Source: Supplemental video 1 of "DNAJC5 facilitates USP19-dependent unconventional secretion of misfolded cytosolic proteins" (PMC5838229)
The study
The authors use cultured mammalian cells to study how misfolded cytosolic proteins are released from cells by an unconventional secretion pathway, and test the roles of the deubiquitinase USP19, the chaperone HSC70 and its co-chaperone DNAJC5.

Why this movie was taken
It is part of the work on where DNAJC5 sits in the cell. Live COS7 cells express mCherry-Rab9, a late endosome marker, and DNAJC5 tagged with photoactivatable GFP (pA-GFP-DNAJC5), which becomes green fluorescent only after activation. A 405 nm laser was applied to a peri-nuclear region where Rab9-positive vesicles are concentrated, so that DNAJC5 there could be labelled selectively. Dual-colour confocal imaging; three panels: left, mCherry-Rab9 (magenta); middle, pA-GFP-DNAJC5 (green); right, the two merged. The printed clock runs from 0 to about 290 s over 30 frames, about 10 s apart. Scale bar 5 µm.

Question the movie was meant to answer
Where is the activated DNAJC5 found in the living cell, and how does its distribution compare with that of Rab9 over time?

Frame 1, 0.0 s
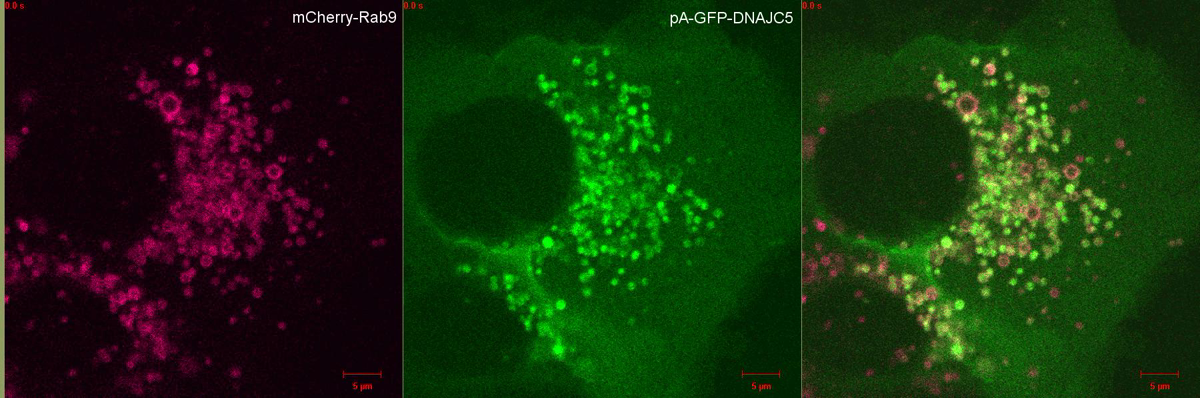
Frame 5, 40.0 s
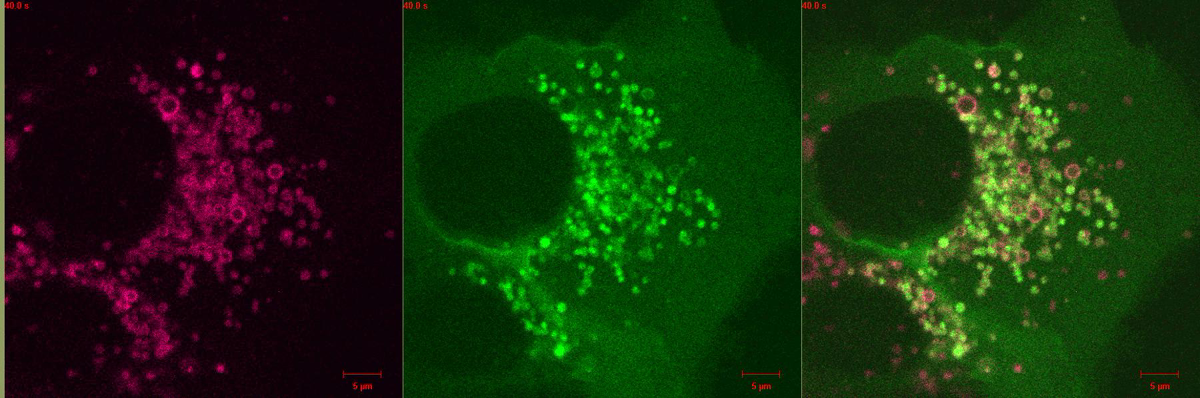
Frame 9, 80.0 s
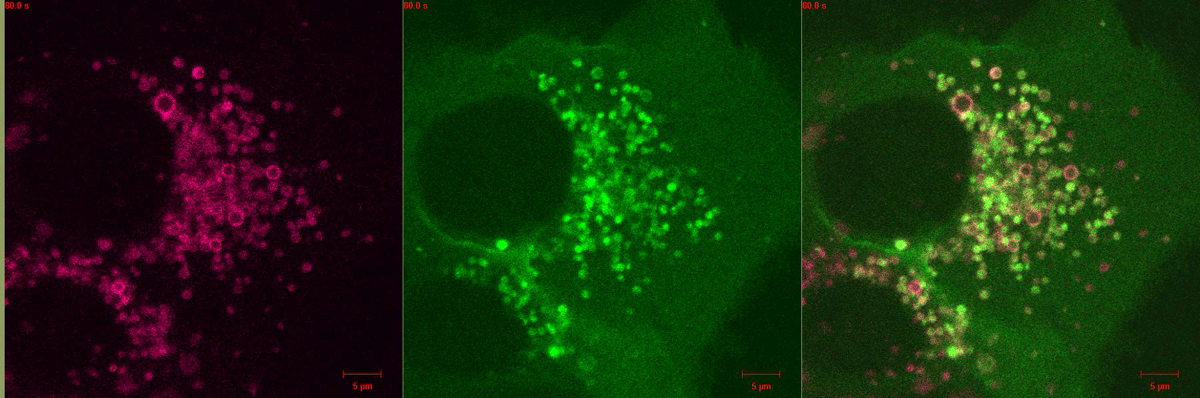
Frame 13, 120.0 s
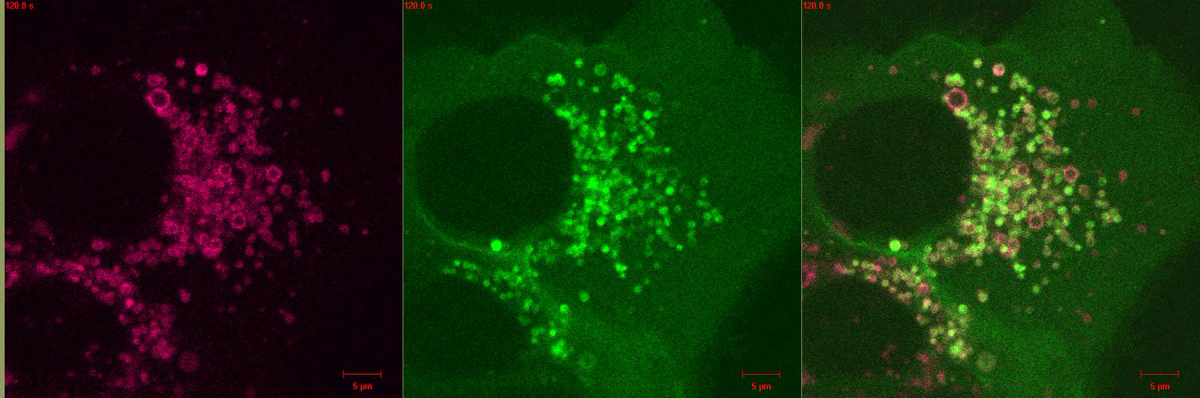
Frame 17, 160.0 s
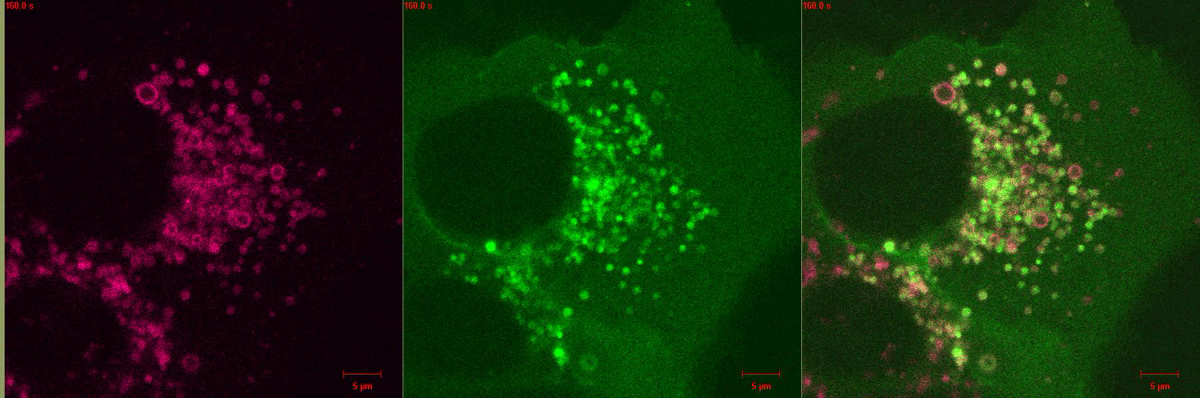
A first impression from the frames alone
Many DNAJC5 vesicles look filled where Rab9 looks ringed, so a luminal pool is possible. Frames: Rab9 resolves as rings on many endosomes, while DNAJC5 on many of them looks like filled spots and only on some like faint rings. Established: Rab9 lies on the cytosolic face. Inference: if the same vesicle is ringed in one channel and filled in the other, some DNAJC5 could be inside, for example on intraluminal vesicles, which would matter for export of cytosolic proteins. Unresolved small vesicles, blur, saturation or a channel difference could produce the same look. GFP is usually dimmed by acidity, so a bright lumen would also imply weak acidity or protected intraluminal membranes.

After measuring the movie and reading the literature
Filled DNAJC5 spots do not prove luminal DNAJC5
In one cell, DNAJC5 was darker inside than at the rim in 19 of 23 tracked larger Rab9 rings and clearly filled about five smaller ones, which cannot show whether DNAJC5 is in the lumen, although later papers showed that it can be.

The tests that would settle topology, protease protection and pH neutralisation, cannot be run on a movie. What can be tested is whether one vesicle is ringed for Rab9, which lies on the cytosolic face (established), and filled for DNAJC5. The impression is visible: many DNAJC5 objects are filled spots and several Rab9 objects are rings.

On larger endosomes it mostly fails. Of 23 persistent Rab9 ring chains 1.2 µm or wider in this one cell, DNAJC5 is darker at the centre than at the rim in 19, flat in 2 and brighter in 2, one of them saturated. In the cleanest hand-followed endosome the DNAJC5 centre equals the outside level (74 against 72, rim 94). Acid can quench GFP (established), so dark does not mean absent.

On smaller ones it partly holds. Six chains at five positions, all about 1.07 µm and almost unsaturated, have a Rab9 ring and clearly filled DNAJC5. Persistent rings are also far commoner in Rab9 than in DNAJC5, 52 against 10. Red-selected small rings show filled green in 40-47%, more than the reverse, and DNAJC5 profiles are slightly narrower. These measurements go against a pure artefact.

Other measurements go the other way. When vesicles are chosen on both channels together, red-ring/green-filled detections number 31 of 1127 and the reverse 26. In 83 averaged tracks the counts are 3 and 2. Between 59 and 66% of small red rings have no clear green partner, so much of the impression compares different vesicles. A green vesicle overlapping a Rab9 ring would look filled as well. Optical modelling could not decide, since it called even Rab9 a ball. Movie 2 has no Rab9 and is mixed: thin DNAJC5 rings on vacuoles and one saturated filled body.

The source paper reports co-localisation, shows cargo filling Rab9 rings (Fig. 3d) and draws DNAJC5 in the lumen as a model (Fig. 9); Fig. 6c and supplementary pages 9-11 do not test it. Later papers show luminal DNAJC5 by a pH sensor and by Rab5-Q79L endosomes with protease protection.

My reading, about 65%: mixed populations, small size, saturation and noise make most of the contrast (inference), while luminal DNAJC5 in about five vesicles is possible and untested. What is left as new is only a possible size dependence, seen in one cell.

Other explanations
1. Real luminal DNAJC5 in some vesicles near 1.1 µm. For: 6 chains at 5 positions, narrower green profiles, direct evidence elsewhere. Against: a small green vesicle above, below or overlapping a Rab9 ring would look the same; the red dips there are small (9-17 grey levels); 1 of 10 green ring chains shows the reverse. About 30% as the cause of those five positions; about 50% that some luminal DNAJC5 exists in this cell.
2. Different populations: large Rab9 rings poor in DNAJC5 and small DNAJC5-rich spots. For: 59-66% of small red rings lack clear green; dip G falls with green brightness (rho -0.50). Part of the best explanation.
3. Poorer resolution in green. Against: similar ring fractions at 2.0 µm (28% vs 24%), narrower profiles. Under 10%.
4. Acid quenching hides luminal GFP (established property), so dark lumens do not exclude luminal DNAJC5. Cannot be tested here.
5. Aggregates or storage bodies for the brightest spots and the movie 2 body. About 20% for those objects.

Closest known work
PMC9809949 (opened by passages), the nearest: Keima-DNAJC5 enters the lumen of acidic endolysosomes, reduced by bafilomycin; vesicles carry DNAJC5 on the surface and in the lumen. Same protein, compartment and claim; differs in using a pH sensor rather than shape. PMC9876576 (opened by passages): DNAJC5-HaloTag diffuse or punctate inside Rab5-Q79L endosomes; about half protease-protected without detergent. This is the check the first reader proposed; differs in U2OS/HEK293T cells. PMC5838229 (source, opened): luminal DNAJC5 in the model, luminal cargo shown. PMC9127312 (title and opening only): review. Left as new: only the possible size dependence, weakly supported.

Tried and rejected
Shell/ball fitting favoured ball for nearly all vesicles, Rab9 included. Next-frame hold-out lost even the 0.6 µm rings, so it failed its positive control. Small-template chains locked onto filled spots and were replaced by larger rings with a required dip. Movie 2: red-only rings exceed green-only (8-24% vs 3-5%), in a noisy, crowded substrate channel; this goes with Rab9-independent noise in red but proves nothing. Misregistration and repeated frames excluded.

